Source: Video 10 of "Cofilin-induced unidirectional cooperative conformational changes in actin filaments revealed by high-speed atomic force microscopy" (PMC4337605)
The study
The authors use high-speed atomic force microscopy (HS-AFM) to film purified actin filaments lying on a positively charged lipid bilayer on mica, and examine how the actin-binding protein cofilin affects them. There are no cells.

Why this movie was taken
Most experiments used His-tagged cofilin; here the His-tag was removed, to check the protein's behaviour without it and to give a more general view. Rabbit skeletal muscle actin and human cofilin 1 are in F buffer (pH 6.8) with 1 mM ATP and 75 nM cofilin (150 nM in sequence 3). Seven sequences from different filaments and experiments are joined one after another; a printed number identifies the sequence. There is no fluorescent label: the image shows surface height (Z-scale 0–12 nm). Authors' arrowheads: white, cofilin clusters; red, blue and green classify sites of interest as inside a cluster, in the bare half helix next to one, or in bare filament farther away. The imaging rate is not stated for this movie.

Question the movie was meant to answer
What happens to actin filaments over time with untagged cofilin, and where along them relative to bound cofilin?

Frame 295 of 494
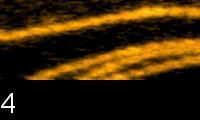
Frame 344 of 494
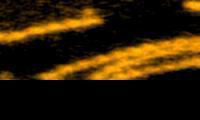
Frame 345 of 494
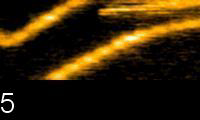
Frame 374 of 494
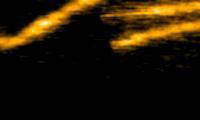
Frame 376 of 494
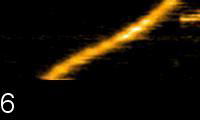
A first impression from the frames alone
An entire marked cofilin cluster is lost as both new ends retreat. Seen: the authors mark three crests around the break at 324. By 339 the longer piece ends about three crest spacings farther back, beyond both of its marked crests. The partner also draws back by about one spacing, past the third marked crest. The bundle hardly moves, so drift is not the cause. Earlier notes treat this mainly as one end shortening, but together the ends remove all the actin under the cluster and some bare actin beyond it. In sequences two and six, tall crests stayed at or near the new ends. Inference: a decorated end has at least two fates, holding or dissolving. Nucleotide state, cofilin occupancy, end polarity or damage at the break could set which one.

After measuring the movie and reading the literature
Cofilin height fades before cut actin shrinks
In one of one events traced from start to finish, the extra height that marks cofilin had faded from a cut actin end for only two scans before that end shortened by about 105 nm and stopped; cofilin-marked ends in four other sequences kept their height.

First, the limits. This is one event. Whether lost height means lost cofilin, which end is barbed, and whether fading causes retreat cannot be tested in this movie. One other event speaks against a general order.

In sequence 4 an actin filament breaks inside a short cofilin cluster. The first reader said that both new ends then retreat until the cluster is gone, and the pixels agree. The left end stands near 152 px to scan 328, falls to about 100 px by 338 and stops, a loss of about 105 nm. The right end draws back from about 160 to 185 px and loses its last tall crest, but for several scans it touches the top of the image. The neighbouring bundle is fixed and the crests of the left arm hold their places, so drift and sliding fail for that end.

The order of loss can be measured. The cluster was taller than bare filament in 25 of 25 scans before the break. Measured just behind the left end, away from arrowheads, height stayed above the bare range in six of six scans after the break, read bare in the next two, and only then did the end move. The right end was also near bare from 328. The lead is short and the height fluctuates: it dipped to 1.04 in scan 320 and was back at 1.37 in 323.

So the end that dissolved was no longer tall when it did so. One of the crests the authors mark on the left piece had never been tall. Four other cut ends kept their extra height (Video 10 sequences 2 and 6, Video 9 sequences 5 and 10), so a free end does not hide height. But in sequence 3 a tall tip and its actin vanish in the same scan, and in sequence 7 a bare end retreats and stops. Video 9 sequence 6 shows at most a weak fade with a small retreat. No other movie examined clearly repeats the whole pattern.

The simplest account is normal end depolymerisation after a short cluster faded. Removal by the scanning tip is a serious rival. The first reader's two fates for decorated ends are compatible with these few cases but not shown.

The paper prints one still of the event and counts break sites; the passages read do not follow the ends. Faster loss at filament ends with ADF is known. What is left is the order of two losses at one cut cluster, a small addition.

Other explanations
1. The AFM tip removed pieces of a loosened end (about 25%). For: steps up to about 10 px, and the end looks pointed or frayed in some scans. Against: standstills before and after, and held ends in four other sequences. A test needs varied tapping force; it cannot be run.

2. Cofilin and actin leave together from a decorated end (about 15%). For: seq 3 does this, and seq 4 still read 1.14 at 326, three scans before retreat. Against: 327 and 328 read bare with the end still at 152-153 px.

3. The height drop, taken alone, is scan variation or end mobility (about 25%). For: only two bare readings on the left before retreat, and the ratio jumps scan to scan (1.04 in 320, 1.37 in 323). Against: bare height and bundle contrast do not fall across the break, and the right end is mostly bare from 328.

4. Drift, sliding or folding of the left arm (under 5%): against, crest register and fixed bundle. For the right piece, tilt and cropping remain partly possible.

5. Decorated ends have two fates, holding or dissolving, as a real switch: not established. The seq 4 ends were no longer tall when they retreated; the seq 3 tip was.

Rival 3 concerns height only, so the figures are not exclusive.

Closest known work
Nearest opened: PMC5505869 (Shekhar and Carlier 2017). ADF speeds subunit loss at both ends of single filaments in TIRF. Same: end loss between severing events. Different, and what is left as new: the order of height loss and actin loss at one end cut inside a cofilin cluster, seen once.

PMC6876572 (opened in passages): cofilin with CAP at pointed ends; it cites Wioland 2017, which I did not open.

PMC11296705 (opened in passages): HS-AFM follow-up; small clusters transiently associate and dissociate on firmly adsorbed filaments. No fate of cut ends in the passages read.

PMC4443854 (abstract only): AIP1 stays on new barbed ends after severing.

Niedermayer 2012 (intermittent depolymerisation) is a reference in PMC5505869; not found or opened.

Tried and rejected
Recoil of the left arm by a whole crest: rejected, bare crests shift only 1.5-2 px. Polarity from half-helix lengths beside the cluster: not usable, both neighbours are about 16-20 px and both sides rise. Half-height end tracking in 321 and 323 failed on a shallow gap. Crest heights at 128 and 173 px in 321-325 were discarded for arrowheads and replaced by an end-anchored measure. My earlier reading that height fell for good as the break began was too strong: a check shows the left end partly tall until 326. A first drift script failed on a software argument. Literature searches for cofilin leaving new ends gave nothing on point.

